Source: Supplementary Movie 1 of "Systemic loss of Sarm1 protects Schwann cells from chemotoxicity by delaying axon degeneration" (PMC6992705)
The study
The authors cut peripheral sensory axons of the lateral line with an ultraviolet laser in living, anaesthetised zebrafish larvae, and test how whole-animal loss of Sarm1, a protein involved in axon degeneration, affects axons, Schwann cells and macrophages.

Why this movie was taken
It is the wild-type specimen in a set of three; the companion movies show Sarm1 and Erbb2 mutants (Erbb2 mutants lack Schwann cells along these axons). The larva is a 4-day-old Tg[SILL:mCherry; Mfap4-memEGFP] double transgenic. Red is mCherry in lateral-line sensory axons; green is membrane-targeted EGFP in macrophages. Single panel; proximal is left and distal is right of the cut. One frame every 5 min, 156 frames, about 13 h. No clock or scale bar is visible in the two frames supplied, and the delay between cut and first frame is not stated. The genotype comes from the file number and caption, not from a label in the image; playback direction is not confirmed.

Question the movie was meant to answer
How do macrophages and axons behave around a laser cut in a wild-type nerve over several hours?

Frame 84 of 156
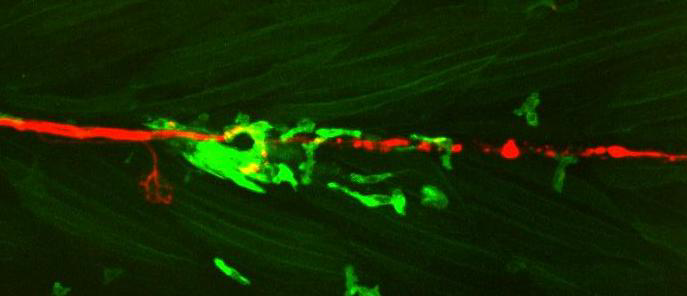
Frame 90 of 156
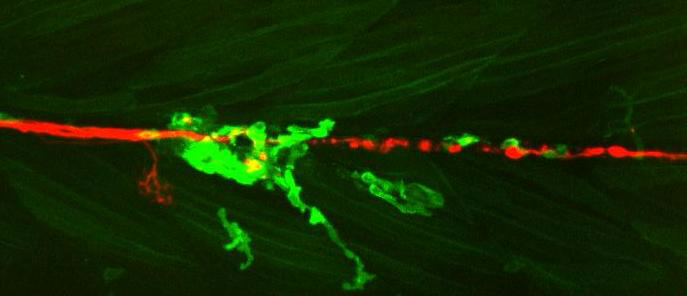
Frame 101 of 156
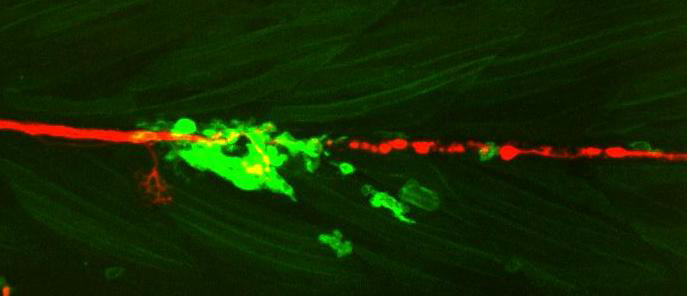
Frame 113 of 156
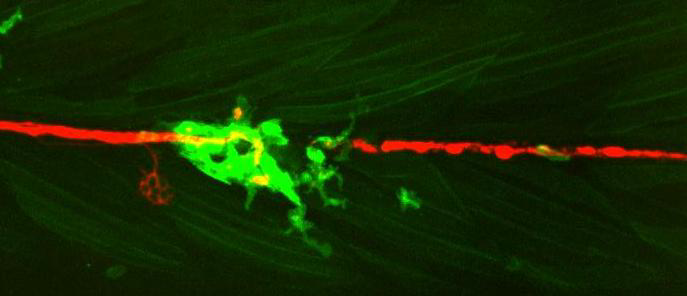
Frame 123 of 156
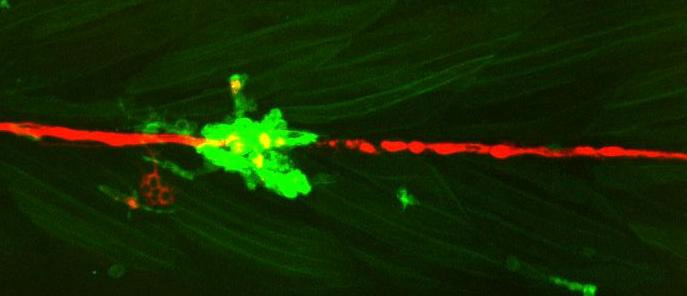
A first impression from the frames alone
A deflected stump end appears to be lost inside the macrophage cluster while regrowth starts from the bend above it. Proximal axons are normally spared after a cut, yet one part of this stump seems to be removed. Time runs backwards in the file. From the first time point (frame 156) a curved mCherry strand hangs off the stump inside the macrophage core. It can still be traced, with interruptions, as a strand ending in a bright blob at about 215 to 310 min (frames 113 to 94). By about 330 to 360 min (frames 90 to 84) it is a row of separate spots plus a cargo-like body. The new axons meanwhile leave from the top of the arch, not from the strand's tip. The stump may therefore drop a bent, damaged end, with macrophages taking the piece, before or as regrowth proceeds from a side position. Notes 14 to 18 treat the strand as bent axon, sprout or cargo; its later loss, considered together with the different exit point, has not been followed up.

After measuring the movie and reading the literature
Bent nerve stump loses strands before successful regrowth
In one laser-cut fish nerve, a thin strand hanging from the surviving end disappears inside a crowd of macrophages, a second appears and partly breaks down, and the lasting regrowth leaves from its upper part; similar false starts are already described, and whether macrophages cause the loss is untested.

What is untested comes first. Nothing here shows that macrophages cut or eat a living stump end: there is no single-axon label, z-stack, lysosome marker or macrophage ablation, and 0 of 2 macrophage-labelled companion movies repeat the event. What follows concerns one stump in one larva.

A cut sensory nerve rebuilds from its proximal end. The first reader proposed that a bent piece of that end is dropped inside macrophages while regrowth starts from the bend above. The file does run backwards. In true time a thin strand hangs from the stump and gains a bright tip by about 90 min. Its link to the stump fades from a median of 116 to 32, with 7 of 7 frames at 175-205 min between 26 and 40; off-strand boxes, not exactly matched, have a median of 14 and an upper tail of 26-36. Frames 118-115 show a blunt hook. A depth shift remains possible.

From 210 min a strand links the stump to red material below again (82), weakly at 235-270 min (60, interrupted at frame 106), and smoothly by 290-305 min. So this is two episodes. Between about 310 and 400 min the link to the large red body drops from 78 to 31, while the upper limb stays near 90 and the lower limb is thinned and beaded, not removed. Three cruder measures did not show this second loss, and the better test was chosen after seeing the movie.

A straight line is weakly present from 275-305 min (42 against a null tail of 16-21), wavers, then strengthens to 104 by 385-450 min. By eye it leaves the descending shoulder of the arch, not its top. The likely account is an unstable stump end, then a first outgrowth whose upper part is kept while its lower part declines. Debris laid against the stump remains a real rival for the lower part, given the cargo passing at 160-215 min.

Among 5 other movies, 1 (movie 5) shows a hooked end that disappears before axons skirt the gap. It has no macrophage label, so it neither supports nor excludes their involvement.

The source paper reports part of this: Supplementary Fig 3 describes retraction to the stump before stable growth, and Fig 1f and Fig 6e show the stump and curved regrowth without the two episodes. The nearest other paper I opened, PMC4457030, describes alternating growth and retraction at the same cut nerve; related die-back and sprout testing are also in print. What is left is one example inside a macrophage cluster: a new case of a known kind.

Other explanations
(1) Strand 2 below the shoulder is macrophage-held debris laid against the stump. For: large mCherry bodies cross the cluster at t=160-215 just before it appears, and it ends on one; its link is weak and interrupted at t=235-270. Against: smooth tapering strand at t=290-305. About 25%.
(2) Depth or projection change hides one continuous strand at t=150-210. For: no z data, saturated green at first, link not fully at null median. Against: stump and cargo stay sharp, link 26-40 in all 7 frames at t=175-205, dark hole visible when saturation is 10-14%. About 20%.
(3) Macrophages actively trim a living misdirected end. For: both losses lie inside dense green. Against: no contact-then-break event resolved, 0 of 2 macrophage-labelled companions show it, and movie 5 loses a stump end where macrophages are not visible, which neither supports nor excludes them. Untested; about 8%.
(4) The whole strand swings up to become the straight fibre. Against: line and lower strand coexist at frames 99-96. About 5%. The upper limb does become the arch.
These overlap, since 1 and 2 concern different parts.

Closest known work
Nearest: PMC4457030 (opened at passages): same nerve and laser cut; both ends retract at once and growth cones alternate growth and retraction before crossing. No passage found on macrophages taking stump ends.
PMC6992705 (source, opened): sprout retraction before stable growth in the same nerve; not tied to macrophages.
PMC3780720 (opened at passages): lateral line die-back of both ends in the first one to two hours, leukocytes clear debris; earlier than the second loss here.
PMC6008306 (opened at passages): zebrafish motor sprouts extend and retract, then one pioneer stabilises; different nerve.
Not opened, listing only: PMC6242819 (worm engulfing cells), PMC4214607 (lateral line axon and Schwann cell regrowth).
Left as new: one example in which two successive strands are lost or thinned inside a macrophage cluster, with the lasting fibre leaving from the shoulder of the second.

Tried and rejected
Single strand from frame 156 to 84: not supported; link 26-40 in 7 of 7 frames at t=175-205, though hidden continuity stays possible. Exit from arch top: replaced by the shoulder (by eye). Complete loss by frame 84: rejected, lower limb stays well above null. Three measures that did not separate the phases: fixed-window bottleneck after t=310, limb brightness and lowest connected row, gap-box mean. They mix cargo with strand, which is why I added the body-link and split-limb test after the first draft; it was chosen knowing the movie and is not independent confirmation. Movie 2 as a repeat: rejected. Duplicate frames and gross drift: not the cause. Two searches on macrophages and axon ends gave no direct match; limited search.

